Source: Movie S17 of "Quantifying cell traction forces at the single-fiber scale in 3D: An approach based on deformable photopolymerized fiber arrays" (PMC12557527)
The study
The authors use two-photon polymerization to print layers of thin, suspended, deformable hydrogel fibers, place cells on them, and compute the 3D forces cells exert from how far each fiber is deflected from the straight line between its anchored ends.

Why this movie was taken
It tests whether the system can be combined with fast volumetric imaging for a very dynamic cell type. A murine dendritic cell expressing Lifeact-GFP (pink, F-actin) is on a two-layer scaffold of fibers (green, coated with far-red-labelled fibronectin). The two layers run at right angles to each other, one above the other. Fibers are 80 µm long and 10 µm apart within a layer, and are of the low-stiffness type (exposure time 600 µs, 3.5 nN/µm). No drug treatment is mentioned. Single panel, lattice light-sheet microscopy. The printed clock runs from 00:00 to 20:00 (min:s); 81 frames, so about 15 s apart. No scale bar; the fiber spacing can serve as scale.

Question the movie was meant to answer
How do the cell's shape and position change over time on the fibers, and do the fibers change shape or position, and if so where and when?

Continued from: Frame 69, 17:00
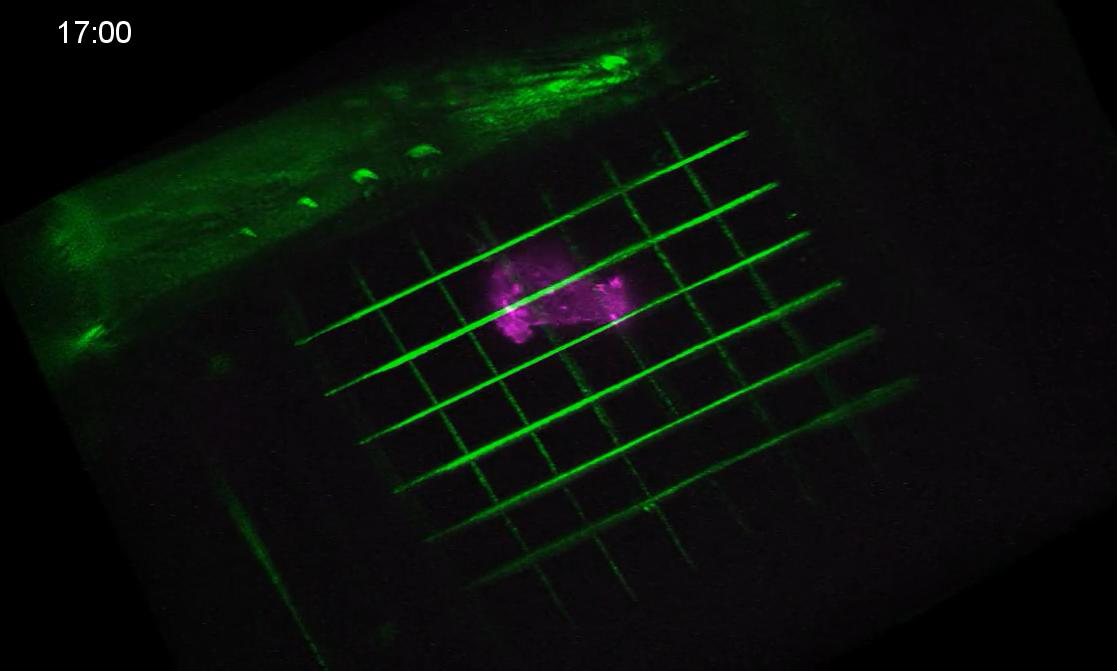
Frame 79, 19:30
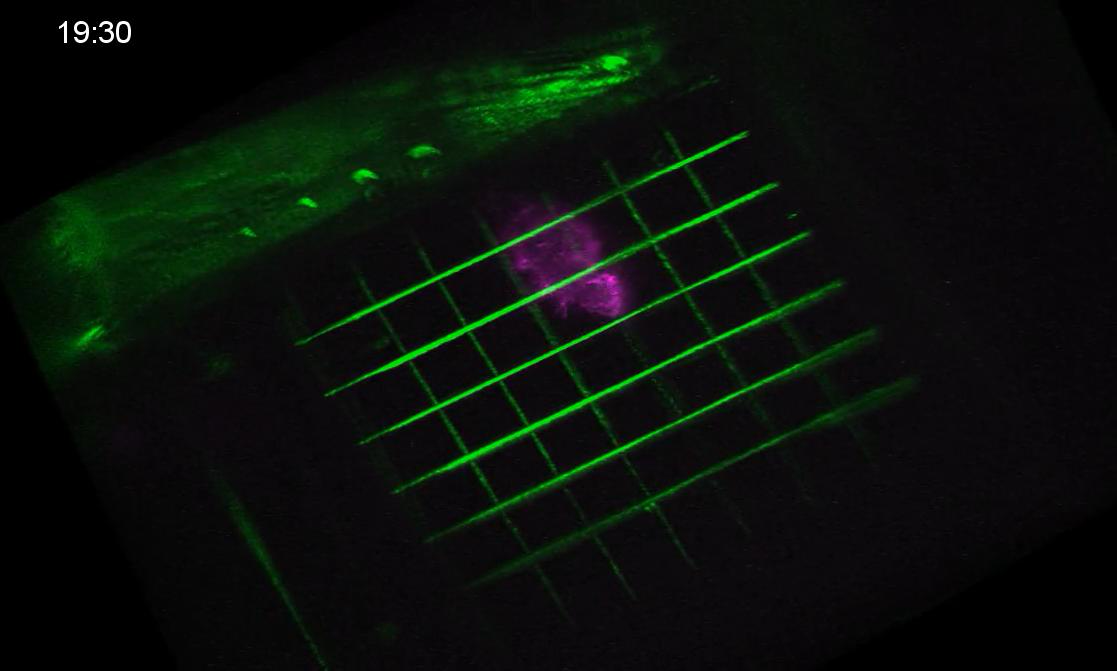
The dendritic cell carries through its sideways turn, moving most of its body across the neighbouring fiber and over the outermost one, toward the scaffold wall. The bright, crumpled mass at the abandoned front is pulled in by 17:30, while dim Lifeact spreads past the outermost fiber. By 18:45 the leading part has split into two lobes. The dimmer one, stretched along this fiber, retracts by 19:30, leaving one rounded front about 5 µm farther than at 17:00. Competing Arp2/3-driven protrusions, one winning as the other retracts, would probably explain this.

The rear lobe barely moves and stays Lifeact-rich, its corner still at the middle fiber, so it probably remains attached there. Between the two parts, the cell narrows at the neighbouring fiber, giving an hourglass shape around 18:45–19:00. It may be squeezing past or folding over that fiber, with myosin II pinching the waist; the nucleus is unlabelled, so its passage cannot be judged.

The parallel fibers stay straight in this view even with the cell spanning three of them. The faint orthogonal fiber beneath the rear lobe does move, by about 0.3 µm between 19:15 and 19:30, as the dimmer lobe is taken in. The rear thus probably still bears load on the other layer, and the authors' force map (Movie S18) reports 26–39 nN over this interval, including pulls along the viewing direction that cannot be seen here.

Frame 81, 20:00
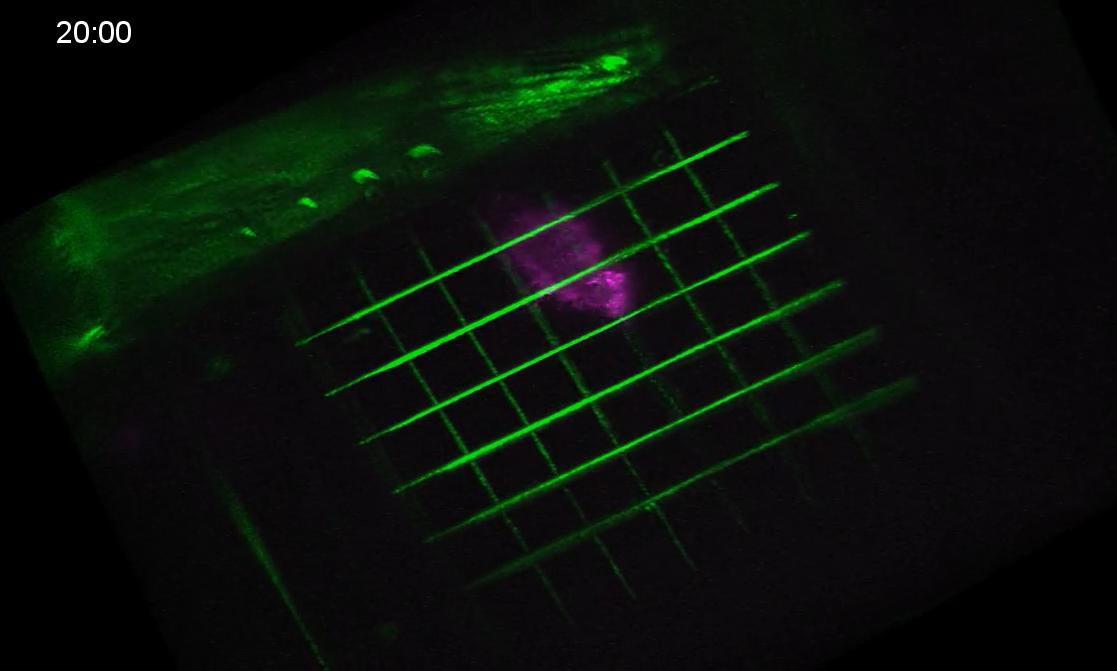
The dendritic cell holds its sideways position, with its front over the outermost fiber and its rear corner still at the middle one. Neither end clearly advances, so the turn has paused, at least for these 30 seconds.

Actin remains dynamic within this nearly fixed outline. The thin spikes on the rear lobe's flank shorten into a smoother edge, while bright Lifeact patches shift toward the side facing the neighbouring fiber. They are probably ruffles or folds being remodelled, or actin gathering at that contact. The front lobe loses its distinct ridges and looks more even, perhaps because its ruffles flatten, although a small focus change would look similar.

The parallel fibers remain straight, and the orthogonal fiber beneath the rear lobe keeps the small shift it took at 19:30, so the pause does not release it. Over 20 minutes, the cell repeatedly swapped fronts, bending fibers at its margins by about a micron for one to a few minutes and letting them spring back as each contact was given up. The hold on the first fiber, which bowed it for more than ten minutes, was the exception. This suggests steering by rapid actin remodelling with brief, locally strong grips of a few nanonewtons per fiber.

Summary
A dendritic cell moves by coupling actin-driven protrusion at one side to withdrawal elsewhere, probably powered by Arp2/3 and myosin II, neither of which is labelled here. On these soft fibers the cell repeatedly reassigned its front, and each new grip tugged a fiber before it was given up. At 00:00 it spanned two gaps between parallel fibers. By 01:30 it had dropped its pointed attachment and rounded up. From 02:00 to 06:00 it kept a spiky, branching hold on one fiber (the second from the scaffold wall), then traded it for advance along the middle fiber. It compacted by 08:30 and reversed by 10:00. It then stretched the opposite way along the fibers to about 30 µm by 15:00, with an actin band across its waist. From 15:45 it turned sideways, and by 19:30 it had moved much of its body over the outermost fiber, pausing by 20:00. Despite a path of about 35 µm, its net displacement was only about 12 µm, which suggests exploration rather than persistent migration.

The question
The movie answers the cell part clearly. The cell goes from spread (00:00) to compact with a spiky neck (04:45), irregular (10:00), elongated (15:00) and two-lobed across fibers (20:00), moving both along and across the fibers.

It answers the fiber part too: the anchored ends hold, but the fibers bend where the cell pulls them. The second fiber from the wall is bowed about 1.1 µm toward the cell at first, about 0.8 µm from 03:30, relaxes further at 09:15–09:45 and is nearly straight by 12:30, once the cell lets go. Three orthogonal fibers are pulled toward or along with the body and then recoil: one by about 1.3 µm (00:00–03:00, released 04:15–05:45), one by about 0.9 µm (05:45–07:45, released by 08:45) and one by about 0.9 µm (14:15–15:00, released fully at 16:00). A fourth, under the rear, sways more slowly. Untouched fibers stay still to a few hundredths of a micron apart from an early common drift, so these are cell pulls of a few nanonewtons per fiber. The other parallel fibers show no clear in-plane bend. The authors' 3D analysis of this movie (Movie S18) gives a total contractility of about 15–44 nN, highest near 05:30, 07:15 and 16:30, lowest near 09:45, and includes deflections along the viewing direction that cannot be seen here.

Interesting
1. The cell changed front several times (about 06:00, 10:00, 12:30 and 17:00), and fiber recoil accompanied the loss of old fronts (08:45 and 16:00). Competing protrusions could be sampling the scaffold without a guiding cue, with the losing adhesion slipping under load. I am confident of the switching and recoil, not their cause. A chemokine gradient, an adhesion marker, or Arp2/3 or myosin II inhibition would test this; lower light doses would check for phototoxicity.

2. An actin band crossed the waist beside an orthogonal fiber at 15:00, when fibers at the cell's two ends were drawn toward each other, and had dispersed by about 15:45. It might be a contractile band, a grip, a membrane fold, or the Arp2/3-dependent perinuclear actin that dendritic cells build in narrow constrictions without needing myosin II (PMC4796365); my confidence in any one is low. Myosin IIA, membrane and nuclear markers with 3D views would separate these, and changing fiber spacing would test confinement.

3. Dim Lifeact lobes preceded the main body (13:15 and 15:45). Membrane may advance first as blebs or thin veils, with actin filling in later. Confidence is low to moderate, because focus could also dim a lobe, and the cell's mean Lifeact signal falls by about 60% over the movie, probably in part by bleaching. A membrane marker, volumetric ratio imaging and Arp2/3 inhibition would test it.

